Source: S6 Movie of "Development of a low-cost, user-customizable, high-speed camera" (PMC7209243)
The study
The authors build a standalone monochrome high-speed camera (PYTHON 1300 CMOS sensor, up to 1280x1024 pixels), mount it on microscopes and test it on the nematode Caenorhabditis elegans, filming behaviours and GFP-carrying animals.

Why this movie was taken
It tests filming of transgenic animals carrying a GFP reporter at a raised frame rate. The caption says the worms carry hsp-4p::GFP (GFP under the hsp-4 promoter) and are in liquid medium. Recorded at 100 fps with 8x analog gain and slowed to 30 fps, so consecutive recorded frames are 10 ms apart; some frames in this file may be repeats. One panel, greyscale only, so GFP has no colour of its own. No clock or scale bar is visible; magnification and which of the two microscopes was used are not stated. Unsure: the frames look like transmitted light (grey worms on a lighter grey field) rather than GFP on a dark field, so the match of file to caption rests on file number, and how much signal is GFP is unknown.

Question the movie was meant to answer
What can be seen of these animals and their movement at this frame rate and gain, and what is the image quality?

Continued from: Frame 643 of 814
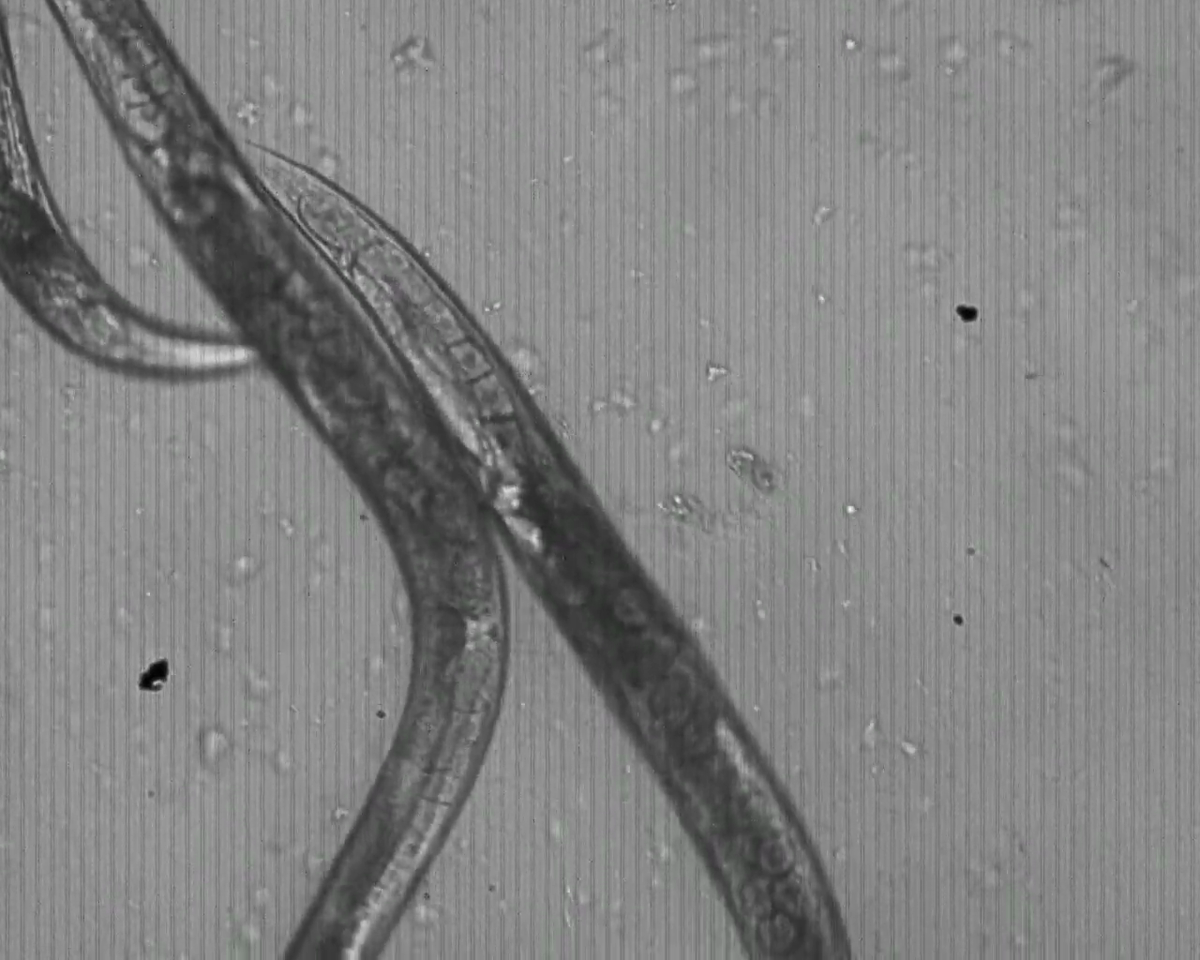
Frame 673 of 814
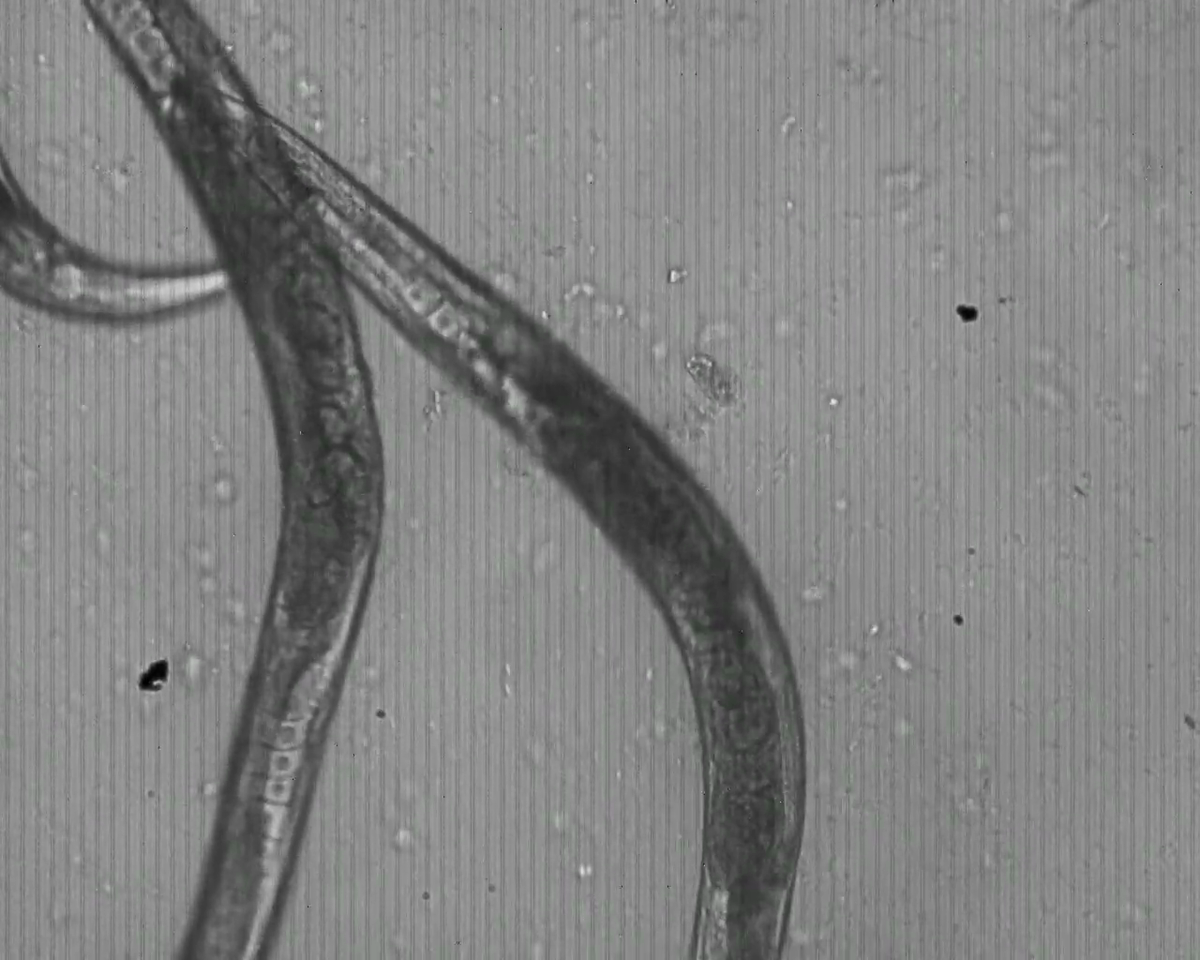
The largest worm brings its next wave tailward. The bend just appearing near the embryo-like outlines deepens, most clearly in the second half of the interval, and spreads into the dark gut as the arched tail region straightens. Concave-side muscle is probably shortening in mid-body while the previous contraction decays nearer the tail, supporting forward swimming. The whip tail now crosses the second worm without buckling, so it probably slides past at another depth. The oocyte-like row returns toward the midline, suggesting the roll is reversing rather than continuing.

The second worm moves its strong bend from the oocyte-like row into the dark mid-body, where it opens into a broader arc. This wave again runs toward its pale tail, fitting forward swimming. As that flank swings away, a wedge of liquid opens between the two worms.

The third worm keeps its neck hooked and its tip at the flank, with no clear withdrawal. Common drift, shared by debris, accounts for much of its displacement over at most 0.3 s.

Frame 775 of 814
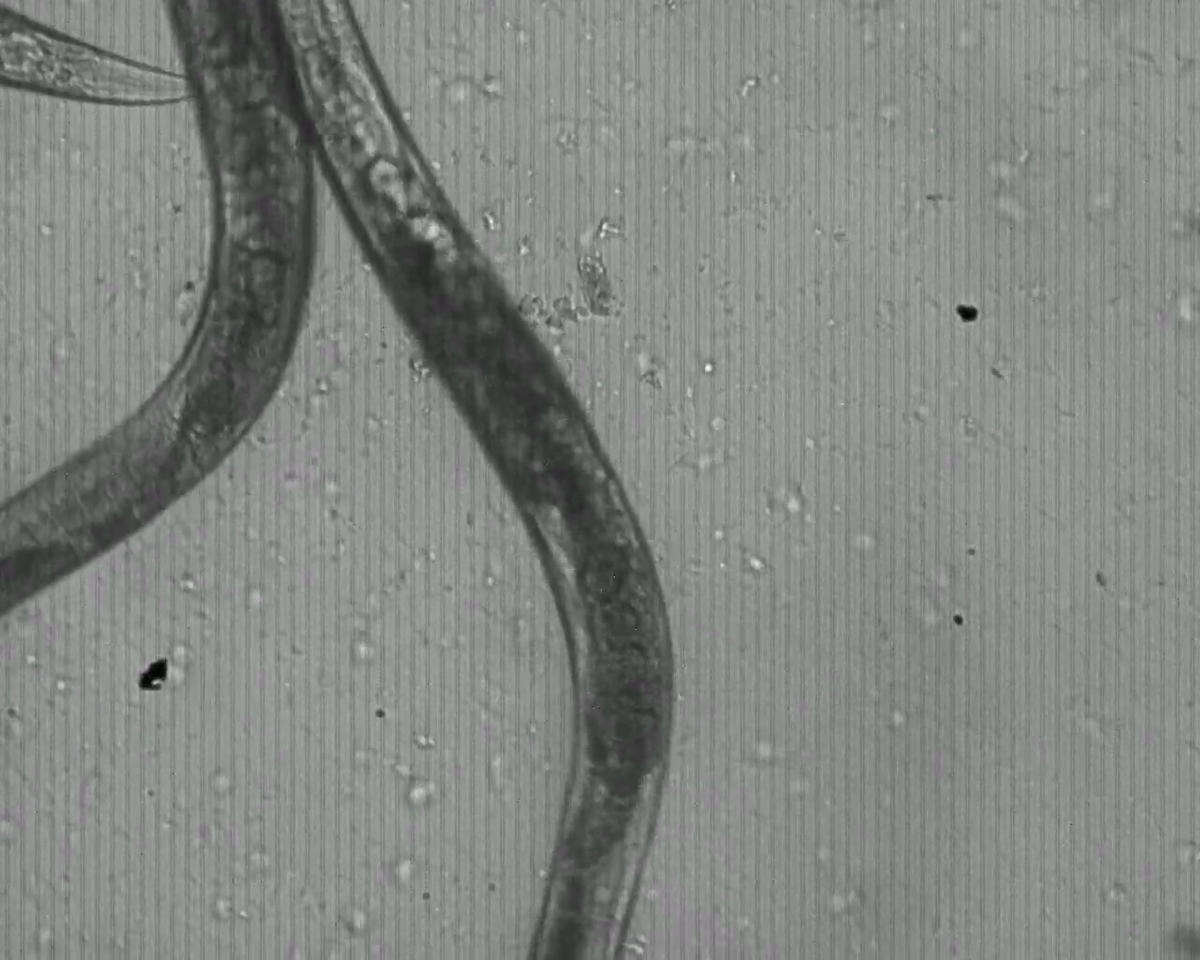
The largest worm passes one bend off and starts another on the same side of view. The arc leaves the embryo-like region, crosses the dark gut and fades through the pale tail region, whose whip sweeps clear of the neighbour. A new bend then deepens at the embryo-like outlines as the tail flank swings back against that worm. Between them the opposite bend shows only as a slight S at the gut-tail junction. The first bend began with the bright body on the concave flank, whereas the second forms with it past the midline toward the outer flank, so the animal has turned between them. The two bends are therefore probably opposite half-strokes seen on one side, not a full cycle: views of the organs like this one have recurred about every 195 frames, roughly 2 s at the stated rate, twice this interval of at most about 1 s.

The second worm straightens its mid-body, then forms a strong bend near the oocyte-like row that travels into mid-body, supporting forward swimming.

The third worm unhooks its neck while its tip stays at the flank, probably as concave-side muscle relaxes; touch still brings no clear withdrawal. Its tip loses brightness as it sharpens, again favouring focus over GFP, and now shows fine lines running down the centre to a blunt end, as expected for the pharyngeal lumen and mouth, which firms the head reading.

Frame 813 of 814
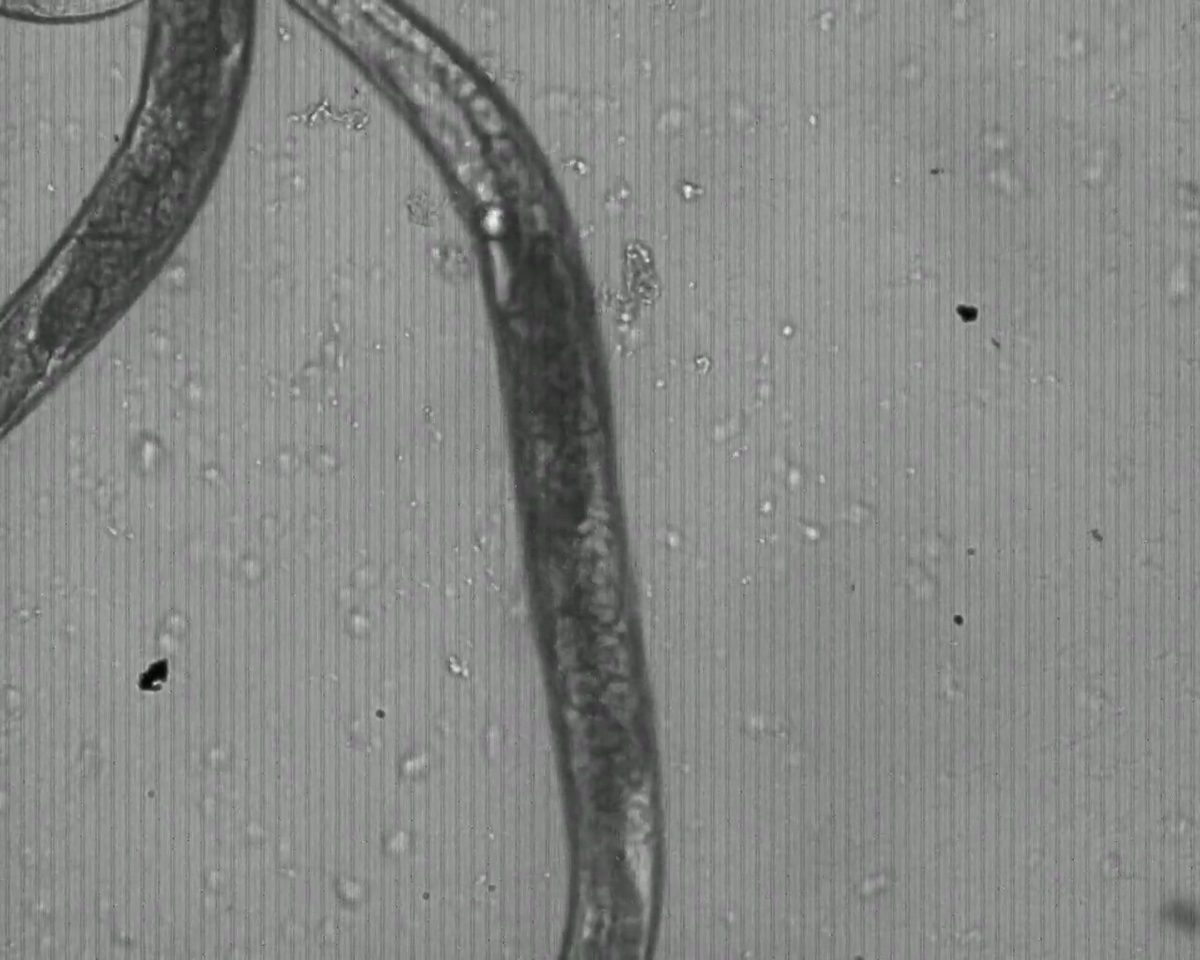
The largest worm runs its bend tailward again: the curve leaves the embryo-like stretch, crosses the dark gut and settles in the pale tail region, mostly in the first half of at most 0.38 s. Mid-body straightens with only a faint counter-curve, probably because muscle there relaxes as segments nearer the tail shorten, again supporting forward swimming. Its tail flank separates from the second worm, and debris now lies in the liquid between them. Ovals sharpen in mid-body, firming the embryo reading.

The bright body returns to the concave flank, so the worm is still rocking. It brightens far too quickly for hsp-4 induction; refraction is likelier, so reporter activity remains unread.

The second worm opens its strong bend, and the remaining arc lies nearer its tail, consistent with forward swimming. The third worm's tip parts slightly from that flank and curves out of view, perhaps a withdrawal, though both bodies and the debris shift, so a touch response stays unproven.

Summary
Each worm bends by contracting muscle on one side while the opposite side relaxes, and passing this along the body pushes on the water. The film spans at most 8.1 s.

The largest worm repeatedly sends bends past its gut toward a whip-like tail, as between frames 169 and 221 (≤0.5 s). This fits forward swimming. It also rolls to and fro in step with the bending: the same view of its organs returns about every 195 frames (169, 367, 559, 765), roughly 2 s at the stated rate. Same-sided bends in between, such as those at 673 and 775, are probably opposite half-strokes seen after the body has turned. Between matching poses at 169 and 559 it gains less than a body width headward against distant debris and shifts sideways more.

The second worm's lined, pharynx-bearing end (169–233) is its head; the pointed end seen at 511–603, on the far side of the same mid-body, is its tail. Its bends run from head to tail throughout, including 395–455, so it probably swims forward all along.

The third worm flexes its head, where a two-bulbed pharynx is clear at 281–299. It meets its neighbour from about 233, 372 and 581, and parts slightly by 789. Shared drift makes speeds unreliable at 1–57 and 613–690.

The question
The movie answers much of it for movement. Frame rate and gain were enough to follow bends along the body, with nearly 200 frames per full cycle of the largest worm, although the fastest sweeps blurred (97, 385, 505). The cycle's length in frames is firm, but its length in seconds rests on the stated rate, and a brief surge shared by all three worms near 387–399 hints at skipped frames. Cuticle outlines, dark gut, pharynx, compartment walls and embryo-like ovals are resolved when in focus (169, 281, 367). Vertical striping, narrow focus and drift hide finer texture.

It does not show reporter activity. Contrast looks like transmitted light, and bright patches come and go with focus and rolling, much too fast for new GFP synthesis. Heads glow when out of focus (117–155) and lose the glow when sharp (169, 221). Whether some brightness is GFP remains unknown.

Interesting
1. The largest worm beats slowly, at about 0.5 Hz if the stated rate holds. The same study's thrashing film repeats about every 118 frames at 211 fps, near 1.8 Hz. In other work, swimming slows in more viscous liquid [PMC4277086]. A thin liquid film, crowding, this strain or the timing could explain it. Confidence in the frame count is high and in the cause low. Film this strain and wild type in deep and shallow drops with a clock in view.

2. The roll is locked to the bend cycle, so swimming here may include twisting. Confidence in the locking is high; its cause is unknown. Film from two angles, comparing wild type and checking this strain for a roller marker.

3. The third worm's nose stays at its neighbour's flank for more than a second (372–511, 591–775) without clear withdrawal, although nose touch triggers reversal in other work [PMC2729924]. Contact may be too gentle, at another depth, or ignored during swimming. Confidence is low. Touch noses with a calibrated probe in liquid and on agar, alongside touch-defective mutants.

4. The largest worm's bright body sits where the oocyte-like row meets the dark mid-body (169, 367, 813), the place expected for a spermatheca, the site of sperm storage [PMC6473838]. It could be sperm, a refractile body or reporter signal. Position suggests a spermatheca only moderately; GFP is a guess. Image with excitation on and off, mark sperm, and compare unstressed, tunicamycin-treated and *xbp-1* mutant worms.

